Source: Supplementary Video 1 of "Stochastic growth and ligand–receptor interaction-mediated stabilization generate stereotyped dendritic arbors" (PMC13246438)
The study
The authors film the branched dendrites of the PVD sensory neuron in living, levamisole-treated worms, and test what the dendritic receptor DMA-1, its extracellular ligands (such as SAX-7) and its partner HPO-30 do in shaping them.

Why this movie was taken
It is the wild-type reference at the L3 larval stage, for comparison with other stages and with receptor and ligand mutants. One fluorescent channel in greyscale shows the PVD neuron; the exact marker is not stated for this movie. By the paper's convention anterior is left and ventral is down. Secondary branches arise from the primary dendrite, and tertiary and quaternary branches are later orders. Each frame is a maximum projection of a spinning-disk confocal stack (12 steps of 0.75 µm, 40x oil objective), taken every 90 s; the printed clock (min:s) runs from 00:00 to 120:00. Frames of such movies were aligned by software. Single panel. Scale bar 5 µm.

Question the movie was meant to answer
What do the individual dendritic branches of a wild-type PVD neuron do over two hours at the L3 stage?

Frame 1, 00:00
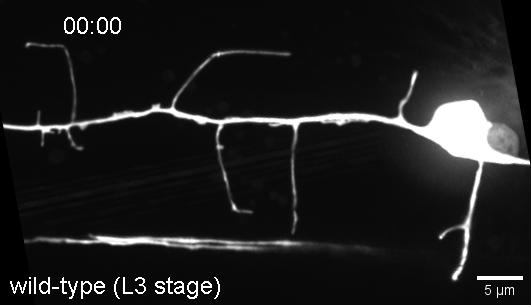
PVD is a mechanosensory and nociceptive neuron whose dendrites branch along the epidermis; the highest-order branches lie sandwiched between epidermis and body-wall muscle [PMC5079751]. In earlier work, epidermal SAX-7 and MNR-1, together with muscle-derived LECT-2, bind DMA-1 on the dendrite. DMA-1, with HPO-30, recruits actin regulators for branch growth. SAX-7 is enriched in lines along the muscle edges, where secondary branches normally turn and form T-shaped tertiary branches. This wild-type movie asks how individual branches grow, retract and settle on that pattern.

Here the arbor is still at an early stage. A thick primary dendrite runs anteriorly from the cell body and carries a few widely spaced secondary branches. Two dorsal branches are already bent sharply to run along the body axis, one anteriorly and one posteriorly, and a ventral branch has a short posterior foot. These are probably young tertiary segments, each with only one arm. A short dorsal branch beside the cell body and the neighbouring ventral branch are still straight. Short stubs on the primary dendrite may be new branches or remnants of retracted ones. The thick ventral process leaving the cell body is probably the axon, which in PVD joins the ventral cord [PMC6605669], although it carries a side branch. The lengthwise bundle farther ventrally is probably ventral-cord axons. One frame cannot show which tips are growing.

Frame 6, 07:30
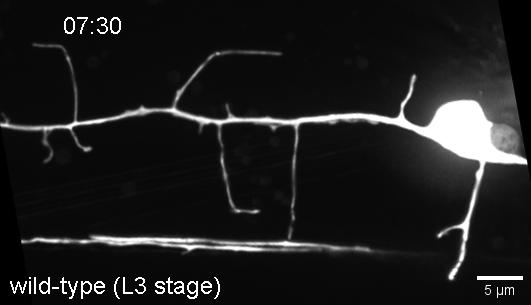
PVD is testing far more branches than it keeps: within minutes, short protrusions emerge from the primary dendrite and existing branches, and many withdraw. A side twig on the footed ventral branch extends by 01:30, shrinks to a bump by 03:00 and is gone by 07:30. A ventral sprout just anterior to that branch appears by 03:00 and then shortens, while a dorsal sprout opposite has lasted since 04:30. So at least some of the stubs are short-lived exploratory branches. This speed suggests actin-driven protrusion that collapses unless stabilised, perhaps by ligand engagement of DMA-1, though neither is labelled here.

Longer branches change more slowly and independently. The ventral foot and its straight neighbour each gain roughly 0.5–1 µm, and a small anterior ventral branch lengthens and curls. Meanwhile both dorsal lengthwise arms shorten by about 1 µm, keeping their bends. Turning along the body axis therefore does not make a tip permanent, and growth is controlled branch by branch.

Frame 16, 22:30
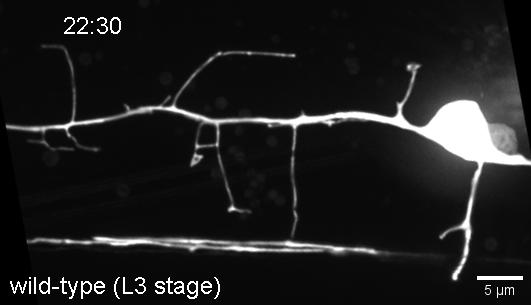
PVD now converts a few exploratory protrusions into longer branches while discarding others. The ventral sprout that had shortened by 07:30 regrows to nearly 5 µm by 12:00, so shortening does not doom a branch. It then stalls and sends a side twig from near its tip toward the neighbouring footed branch by 18:00. That twig stops short; a second twig, starting about 1 µm nearer the primary dendrite, appears to bridge to the footed branch by 21:00 and still does at 22:30. In earlier work, PVD sister branches usually retract after touching [PMC6605669], so this contact, unless it is overlap in projection, tests self-avoidance. The sprout's tip also widens into a small loop.

Other tips turn or split: the dorsal branch near the cell body forms a broadened head, with a transient twig at its base, and the anterior ventral branch gains arms both ways along the body. The footed branch adds a short anterior prong. Probably local receptor–actin activity starts several protrusions per tip. Speed does not secure survival: a dorsal process beside the posterior dorsal branch reaches about 4 µm between 15:00 and 16:30, then shrinks to about 1 µm. The posterior dorsal arm regains about 1.5 µm, mostly after 18:00, whereas the anterior one loses another 1 µm. Meanwhile the dorsal sprout seen since 04:30 disappears by 15:00.

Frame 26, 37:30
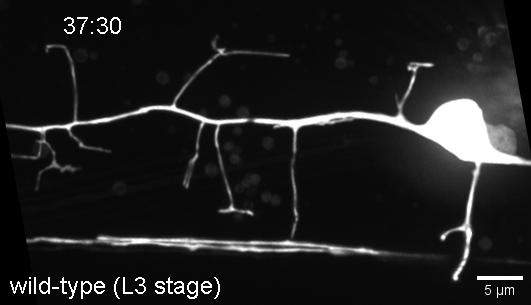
PVD clears the contact between sister branches but keeps growing the branch that made it. The bridging twig has withdrawn to a stub by 24:00 and is gone by 25:30, as expected of self-avoidance, although spontaneous retraction would look the same. The twig nearer the sprout's tip reaches out at 28:30 to within about 0.5 µm of the sister, then shrinks and is gone by 37:30. Meanwhile the parent sprout, mostly after 28:30, extends ventrally to about 7 µm and its tip splits into two close prongs. Retraction is therefore local to the twigs.

Elsewhere, branches turn tips into lengthwise arms. The footed ventral branch extends its anterior prong into a small T, and the broadened head near the cell body becomes a posterior arm of about 2.5 µm. The posterior dorsal branch grows a new process at its bend, perhaps the missing anterior arm or a quaternary branch. The anterior ventral branch grows deeper and forks again, while a second process from the same stem turns anteriorly by 34:30. Growth thus clusters at tips and bends, probably where DMA-1 engages ligand. A ventral sprout near the cell body, present at 34:30, is gone by 37:30; the straight ventral branch barely changes.

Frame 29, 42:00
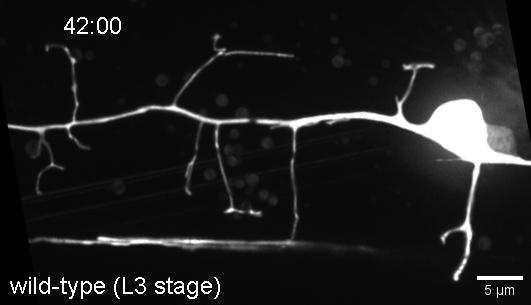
PVD redistributes growth rather than simply adding it: arms lengthen and shorten side by side on the same branch. On the footed ventral branch, the posterior arm gains nearly 1 µm while the anterior prong loses about 0.5 µm. Near the cell body, the dorsal branch extends a short anterior arm and becomes a T, while the twig at its base lengthens by 39:00 and then shrinks. Such opposite behaviour within microns favours local control at each tip, perhaps receptor–actin activity, over a cell-wide growth signal.

Farther anteriorly, retraction dominates after 39:00: the small ventral branch loses about 2 µm of its foot, and the fork beside it loses over 1 µm of its posterior arm. That fork's neighbouring anterior-running arm also vanishes at 42:00, but a focus shift, which dims the ventral bundle, could hide it. A thin process beside the cell body, first visible now, is equally uncertain. The ventral sprout's split tip resolves into one slightly longer tip, so splitting need not produce two lasting branches.

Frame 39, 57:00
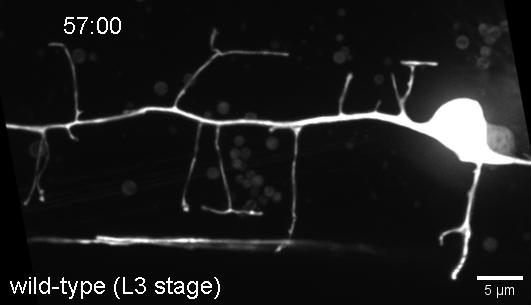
PVD starts a burst of new outgrowth near the cell body while completing a T farther anteriorly. A dorsal branch that is only a bump at 49:30 gains over 3 µm by 51:00, faster than 2 µm/min, and is nearly 5 µm long by 52:30; it then mainly holds that length and straightens. The twig at the base of the neighbouring dorsal T stays a stub until 54:00, then reaches roughly 3.5 µm by 55:30, and a new bud appears between them by 57:00. The T itself barely changes, so initiation is locally switched on. Rapid actin-based protrusion probably drives this; in earlier PVD imaging, filopodia sprouted from local swellings in the same fast-then-pause way [PMC8290545]. Survival is untested.

On the footed ventral branch, the anterior prong regrows by about 2.5 µm, mostly before 49:30, balancing the steady posterior arm. The straight ventral branch finally advances past the ventral bundle, its tip angling anteriorly, and the ventral sprout gains nearly 2 µm. Farther anteriorly, the fork loses its posterior arm, while the neighbouring process whose anterior arm vanished at 42:00 grows ventrally by about 5 µm between 48:00 and 54:00. It crosses the fork's branch by 52:30 and keeps going, so sister overlap here does not trigger prompt retraction, unless they lie at different depths. The small foot retracts again. The thin process by the cell body at 42:00 was gone by 45:00, so it was transient or a focus effect.

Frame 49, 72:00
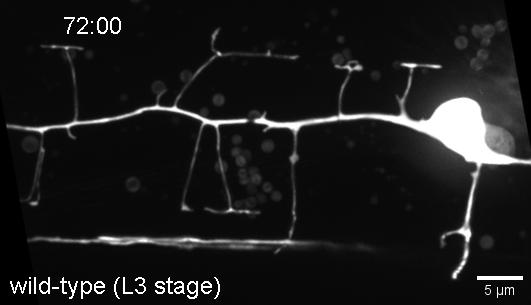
PVD now sorts the recent burst of outgrowth: the branch that reaches the level of its neighbours' arms becomes a T, while shorter protrusions are lost. Near the cell body, the new dorsal branch bends its tip by 60:00, extends a short posterior arm by 64:30 and then an anterior one, giving a head nearly 3 µm wide with a small loop by 72:00. The adjacent twig, which stopped about 1 µm short of that level, shrinks from roughly 4 to 1 µm, mostly after 64:30, and the bud between them is gone by 61:30.

The most anterior dorsal branch also adds a posterior arm by 64:30, completing its T. These turns at similar dorsal levels fit capture along a SAX-7-rich line, where DMA-1 could stabilise tips, though neither is visible. Ventrally, both long anterior processes turn their tips anteriorly by 64:30, close to the level of the footed branch's arms and about 3.5 µm deeper than the earlier arms that collapsed. Their stalks draw together and lie side by side from about 70:30, with no sign of mutual retraction; different depths could explain this. The posterior dorsal arm gains about 1 µm and sprouts a bud, perhaps an incipient quaternary branch. Elsewhere, a dorsal sprout from the primary dendrite reaches about 2.5 µm at 66:00, shortens to about 1 µm by 70:30 and then regrows. The footed ventral branch largely holds.

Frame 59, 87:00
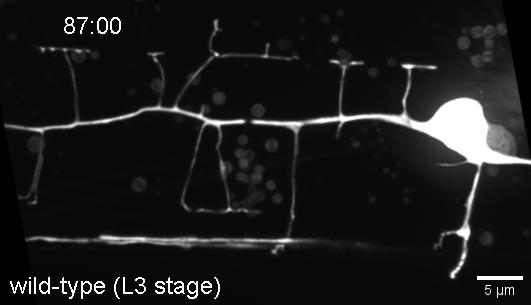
PVD repeats its T-forming sequence and again brings two sister branches together. The dorsal sprout first seen at 66:00 extends mainly after 76:30, reaching over 5 µm by 82:30, then bends anteriorly and becomes a small T by 87:00. Its turn near its neighbours' arms strengthens the SAX-7-line idea. A sprout just posterior shoots to about 4 µm between 73:30 and 75:00, then shrinks steadily to roughly 1 µm, and a ventral one opposite the looped T reaches nearly 4 µm at 81:00 and is also shrinking by 87:00. Fast growth alone does not secure a branch.

Ventrally, the sprout turns posteriorly, comes close to the footed branch's prong by 76:30, backs off by 78:00, and joins it at 85:30, with a dim spot between the tips at 87:00. Contact-induced retraction should follow if self-avoidance acts here.

The two long anterior ventral processes stay bundled. The posterior dorsal arm's bud lengthens to over 1 µm, supporting an incipient quaternary branch. Nearer the cell body, the looped T straightens and widens, while the twig beside its neighbour disappears. A thin process reappears by the cell body, making genuine transient outgrowth there more likely. The primary dendrite's intermittent gap closes repeatedly, so it is probably masking rather than severing.

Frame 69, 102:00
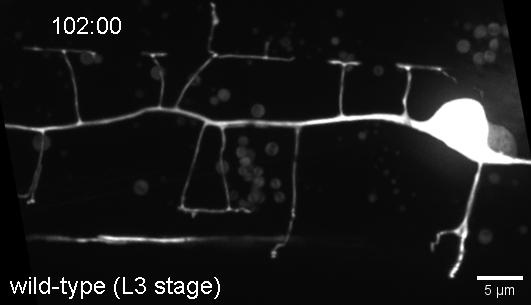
PVD keeps extending its established dorsal Ts while the joined ventral sisters fail to separate. The most anterior T widens by about 2 µm, mostly by 94:30, and the small T by nearly 1 µm. Near the cell body, the posterior arm adds roughly 2 µm of faint, ventrally angled tip after 99:00. The process at the posterior dorsal branch's bend climbs another 2 µm or more, away from the arm's level, favouring a quaternary-like branch over a missing anterior arm.

Ventrally, a narrow gap remains between sprout and prong at 88:30, but from 90:00 they are continuous, so prompt contact-induced retraction did not occur; overlap at slightly different depths remains possible. Their shared segment buds at the sprout's bend and along its length by 97:30, while the footed branch's other arm loses over 1 µm, mostly late.

Exploration continues: a twig from the straight ventral branch points toward that arm at 91:30 but is gone by 93:00, and its tip forks transiently. Low on the T nearest the cell body, a twig regrows by 88:30 at the site of the earlier one and is gone by 94:30, so the site, rather than the twig, persists. The shrinking dorsal sprout disappears by 90:00, as does the ventral one opposite the looped T.

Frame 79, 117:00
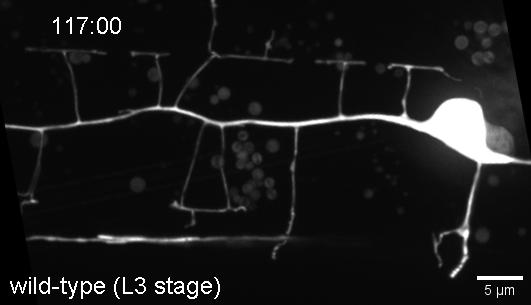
PVD now fills the dorsal line by lengthening the facing arms of neighbouring Ts. The formerly looped T near the cell body widens by about 2 µm, mostly by 109:30, and its posterior neighbour extends its anterior arm by about 1 µm. Farther anteriorly, the small T gains over 1 µm and the most anterior T's posterior arm about 1 µm. Facing tips now end about 2.5 µm apart, so they have not yet tested self-avoidance. This alignment fits growth along a shared SAX-7-rich track.

Higher-order growth continues: the posterior dorsal arm's bud nearly doubles to about 3 µm, strengthening its quaternary identity. Ventrally, the sisters remain joined after 30 minutes while their shared segment extends a ventral bud by about 1 µm, so local outgrowth persists despite apparent contact. The bundled anterior pair also stays together, and one of its tips extends anteriorly and then turns ventrally. The side branch below the cell body lengthens and forks.

Exploration has not stopped. A ventral sprout opposite the formerly looped T returns at 103:30 where an earlier one was lost, and a twig low on the T nearest the cell body returns to its old site at 105:00; both are gone by 108:00. Such repeated sprouting suggests lasting initiation sites. A new sprout hugs the primary dendrite at 117:00.

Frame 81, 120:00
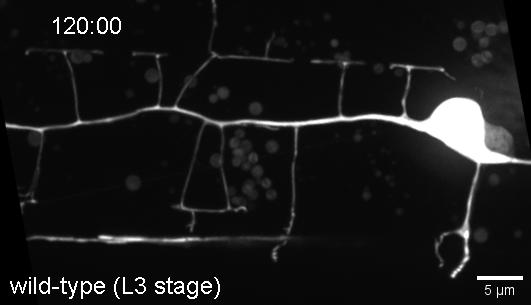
PVD ends the two hours still exploring, while its established branches make only small adjustments. The sprout hugging the primary dendrite at 117:00 is gone by 118:30, as another thin process appears along the dendrite's ventral side, just anterior to the straight branch, and persists to 120:00. Below the cell body, the side branch loses the short prong of its fork. The second T from the cell body extends its anterior arm by about 0.5 µm, narrowing one gap to roughly 2 µm, while the neighbouring T's posterior tip shortens similarly. The ventral sisters remain joined, unbroken since 90:00, and their shared bud gains about 0.5 µm.

Over the movie, this wild-type arbor builds four dorsal Ts through repeated growth and retraction, not steady extension. Turning lengthwise is not enough for survival: arms that turned at the dorsal level or beside the footed branch mostly lasted, whereas anterior ventral arms that turned nearer the primary dendrite collapsed, and short protrusions usually vanished. That bias fits selective stabilisation by ligand-bound DMA-1 along a SAX-7-rich line, as proposed from other work [PMC12680191], but testing it here requires the labelled proteins or mutants.

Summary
PVD builds its dendritic arbor by starting many branches, withdrawing most of the short ones and keeping those that turn along the body axis at particular dorsal and ventral levels. In earlier work, epidermal SAX-7 and MNR-1 with muscle-derived LECT-2 bind dendritic DMA-1, which works with HPO-30 on actin; ligand-free DMA-1 is proposed to drive random outgrowth and ligand-bound DMA-1 to stabilise it [PMC12680191]. None of these is labelled here. At 00:00 the arbor has few secondary branches, and its two dorsal lengthwise arms each run in one direction. Exploratory sprouts come and go within minutes throughout. The dorsal branch near the cell body becomes a T by 42:00. A neighbour sprouts after 49:30 and becomes a T by 72:00, while an adjacent twig of nearly 4 µm is lost. The most anterior branch completes its T around 64:30, and another arises from a sprout first seen at 66:00 and is a T by 87:00. Facing arms then lengthen along one dorsal line, and quaternary-like branches grow from the posterior dorsal branch. Ventrally, two sister branches first join at 85:30 and stay continuous from 90:00 to 120:00, and two long anterior processes cross by 52:30 and run bundled from about 70:30.

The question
Wild-type L3 branches alternate between growth, pause and retraction, each largely independently of its neighbours. Short protrusions usually vanish. Lengthwise arms at the dorsal level keep their turns but can still shorten: the most anterior dorsal arm loses about 2.5 µm over 57 minutes before regrowing. Anterior ventral arms that turned nearer the primary dendrite disappear. New branches can extend faster than 2 µm/min, and net growth comes from a retained minority. The movie answers this clearly as a description: 00:00, 57:00, 102:00 and 120:00 show the dorsal Ts forming, and 37:30 to 42:00 shows opposite changes on one branch. It answers only partly for rates and fates, because it shows one segment of one neuron every 90 s, some tips leave the field, and projection hides depth. It does not test receptor or ligand roles. In the study's dma-1 null movie, short sprouts still appear but no T is seen, so sprouting itself does not require this receptor.

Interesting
1. Sister contact has different outcomes. The bridge present at 21:00 and 22:30 is a stub by 24:00, yet the ventral join stays unbroken for its last 30 minutes and the anterior pair stays bundled for about 50. Wild-type tertiary branches normally retract after contact, and only about 2% remain touching [PMC4811766]. The later cases may escape self-avoidance, the membranes may have fused, or the branches may overlap at different depths. I am confident of the persistence, not of contact. Super-resolution imaging and photoconverting one branch, to see whether label crosses, would help separate these.

2. Survival may depend on reaching the turning line. Near the cell body, two protrusions each reach about 4 µm or more; the one that reaches its neighbours' level becomes a T, while the other stops about 1 µm short and shrinks after 64:30. Anterior ventral arms that turned about 3.5 µm or more short of the later turning level also collapsed. Against a simple rule, a twig at that level from the straight ventral branch lasted under 3 minutes at 91:30, and that branch passed the level without turning. I am moderately sure of the bias. Tracking many branches against labelled SAX-7, or displacing the SAX-7 line, would test it.

3. Initiation sites may outlast their branches. The twig low on the T nearest the cell body grows out near 16:30, 39:00, 55:30, 88:30 and 105:00 from one spot, and a ventral sprout opposite the next T appears at 79:30 and again at 103:30. In other PVD movies, swellings precede such filopodia [PMC8290545], so a lasting actin-regulator patch is a plausible cause, though a geometric feature of the junction could do the same. I am fairly confident of the recurrence, not of the cause; actin imaging and comparison with randomised initiation sites would test it.

